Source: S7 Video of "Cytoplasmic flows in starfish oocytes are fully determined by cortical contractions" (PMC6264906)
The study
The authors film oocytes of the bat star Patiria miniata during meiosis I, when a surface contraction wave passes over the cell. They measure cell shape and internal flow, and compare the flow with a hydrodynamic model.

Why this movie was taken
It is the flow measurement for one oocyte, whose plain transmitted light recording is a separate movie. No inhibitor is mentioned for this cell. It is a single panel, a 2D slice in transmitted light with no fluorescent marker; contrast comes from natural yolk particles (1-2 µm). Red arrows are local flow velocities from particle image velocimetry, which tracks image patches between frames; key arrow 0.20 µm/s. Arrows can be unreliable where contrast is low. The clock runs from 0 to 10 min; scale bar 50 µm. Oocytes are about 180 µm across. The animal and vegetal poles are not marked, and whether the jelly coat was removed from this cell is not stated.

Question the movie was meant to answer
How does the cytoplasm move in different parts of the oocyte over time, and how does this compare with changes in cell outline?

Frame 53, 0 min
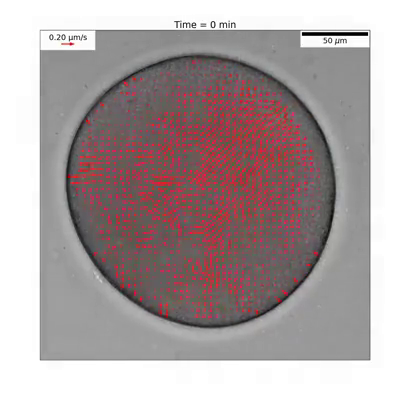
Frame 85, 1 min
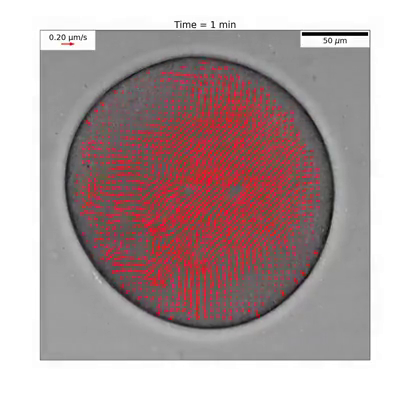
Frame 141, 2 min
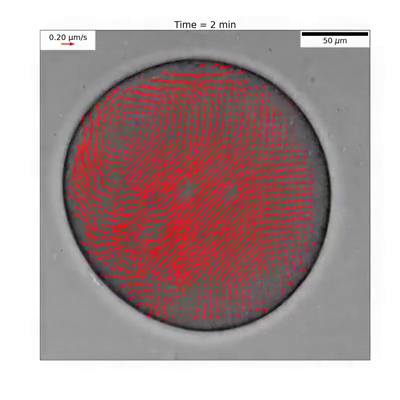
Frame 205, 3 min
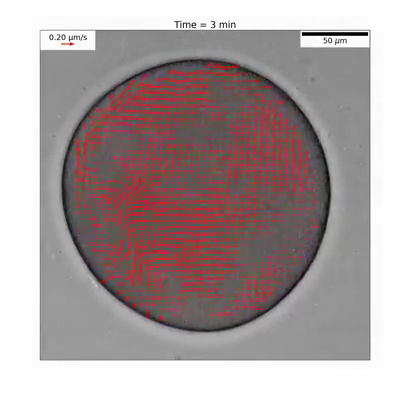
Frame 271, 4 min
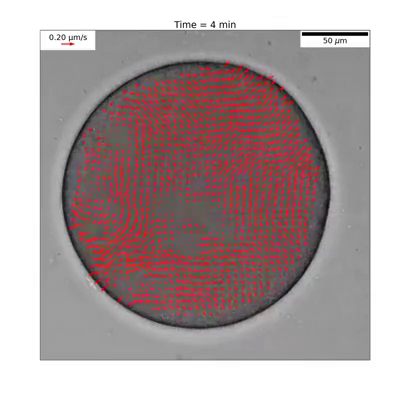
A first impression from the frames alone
Cell-wide circulation, opposite in direction to the wave flow, in an almost circular oocyte before any contracting band is visible. Frames show the central yolk streaming along one axis (up to about 0.26 µm/s), with a curved return layer under one flank around a slow spot (clearest in frames 148-185). The outline stays nearly circular, and the stream fades before the paired flattenings appear. The direction comes from the plain recording. Established: viscous cytoplasm needs a continuing drive, so something acts while shape barely changes. Inference: cortex slides tangentially toward the future wave start, perhaps as a tension gradient forms. This is a flow that normal outline change alone would not predict, so it tests whether shape accounts for all flow. Alternatives are drive by internal cytoskeleton, out-of-plane deformation, or convection in the chamber.

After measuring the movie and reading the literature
Sliding surface stirs an almost round starfish egg
In one starfish egg, while the outline stays nearly round, the surface layer slides at up to 0.4 µm/s toward the end where the contraction wave starts and the inside flows back the other way; this is the first half of the known wave, because slight flattening at that end begins at the same time.

The circulation is real, but it does not come before the wave. I measured flow in S6, the plain recording of the S7 oocyte. The interior is quiet at 10 s. The centre then streams toward the polar-body end, reaching 0.30 µm/s at 150 s, while material along the flanks returns and closes a vortex at upper left. The stream reverses near 270 s. Debris outside barely moves in this phase.

The claim of a resting outline fails. The vegetal edge retracts 5.5 µm by 160 s, and a finer curvature test shows slight flattening at the vegetal end from 40-60 s, as the flow begins. I had first reported that sliding leads flattening by 2-3 minutes; that is withdrawn. Only the strong paired flattening comes later. The source paper reports this order as normal: flow first from vegetal to animal pole, then back. Two of two other readable untreated oocytes, S4/S8 and S12, shift the same way first.

What remains is what drives the flow once the outline slows. In this one cell the outermost 1-3.5 µm slides toward the vegetal end at up to 0.40 µm/s, against a median of 0.008 outside, and sliding weakens with depth. In a Stokes model not fitted to interior flow, normal motion alone explains 77% of the flow at 80 s, 26% at 160 s and none at 200 s. Adding measured sliding gives 92, 87 and 78%; wrong-time sliding fails. So normal motion dominates early, sliding later. This fits the paper's claim that surface motion suffices, and its remark that these two videos show strong tangential flow.

Several results limit this. The second oocyte, S4, slides in the same direction but at only 0.02-0.07 µm/s, with no closed loop. The two flanks of the S7 cell are unequal, so an axisymmetric model is rough. The edge measurement reads -0.06 µm/s at one angle before the flow. Out-of-plane motion was not measured.

The cause is inferred. This cell has no myosin label and no inhibitor. In S12, vegetal actin and myosin rise modestly while contents shift animalward, and the paper's Fig 8D shows weaker flow under blebbistatin. Both agree with contraction starting at the vegetal cortex; neither tests this cell.

The phenomenon is thus published. The addition is one direct measurement of sliding that the paper modelled and left for later work. The next test is the same measurement, with labelled myosin, in the other oocytes.

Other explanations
Normal outline motion alone, in this slice (5%): good early (R2 0.71-0.77 at 80-100 s) and later (0.74-0.89 at 300-410 s), but 0-0.26 at 160-240 s. Out-of-plane deformation was not tested; it would not naturally give in-plane sliding that peaks at the edge.
Internal cytoskeletal drive (3%): expects fastest motion inside or a large residual once edge motion is imposed; neither seen. No inhibitor test.
Chamber convection or stage drift (<1%): outside texture and debris nearly still during the phase.
Whole-cell rolling: partial contributor, mean rotation up to 0.09 µm/s.
A separate event before the wave (3%): flattening at the vegetal end starts with the flow and the paper's normal order is the same; two chevrons in the strain map leave a little room.
PIV artefact (<1%): reproduced on the unmarked recording, quiet at 10 s.

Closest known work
Nearest: PMC6264906 (source, opened). Same two-phase flow, tangential component named for these very videos, contraction-band model. Left as new: edge sliding measured rather than fitted, and shown to predict the interior, in one cell.
PMC5636809 (Bischof 2017, opened, passages only): a RhoA/myosin contraction band starts with vegetal flattening and travels to the animal pole; its simulation notes that a tension gradient drags material up the gradient. No internal flow analysis in the passages read.
PMC10866705 (abstract only): vegetal-directed cortical actomyosin flow in ascidian oocytes after fertilisation; different animal and trigger.
PMC4966953 (abstract only): cortical shear inferred from streaming in C. elegans and mouse; inverse method.
PMC10645513 (abstract only): flow from tangential cortical contraction in elongated Drosophila embryos; theory.
Hamaguchi and Hiramoto 1978 is cited by the source as an early account of the flows; not opened.

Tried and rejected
My earlier claim that convergence runs 2-3 minutes ahead of flattening: withdrawn after a finer curvature test. Stage drift and convection: rejected. Free-slip normal-only model: R2 0.03-0.56 at 60-240 s. Fitted tangential model: R2 0.63-0.97 at 60-240 s, replaced by the unfitted measured-edge test. Axis off by 20 degrees: R2 0.68-0.88 at 80-240 s, worse than 0.85-0.96. S4 edge test: isolated values up to 0.4 µm/s near the animal pole change between lags or sit at one angle and were not used; high overall correlation (0.92) could mean static edge texture biasing speeds down. S10 arrows: too weak. S12 myosin value 1.34 at 120 degrees: probable speckle, not used. Cumulative area strain: fixed angles, not material points, not used.

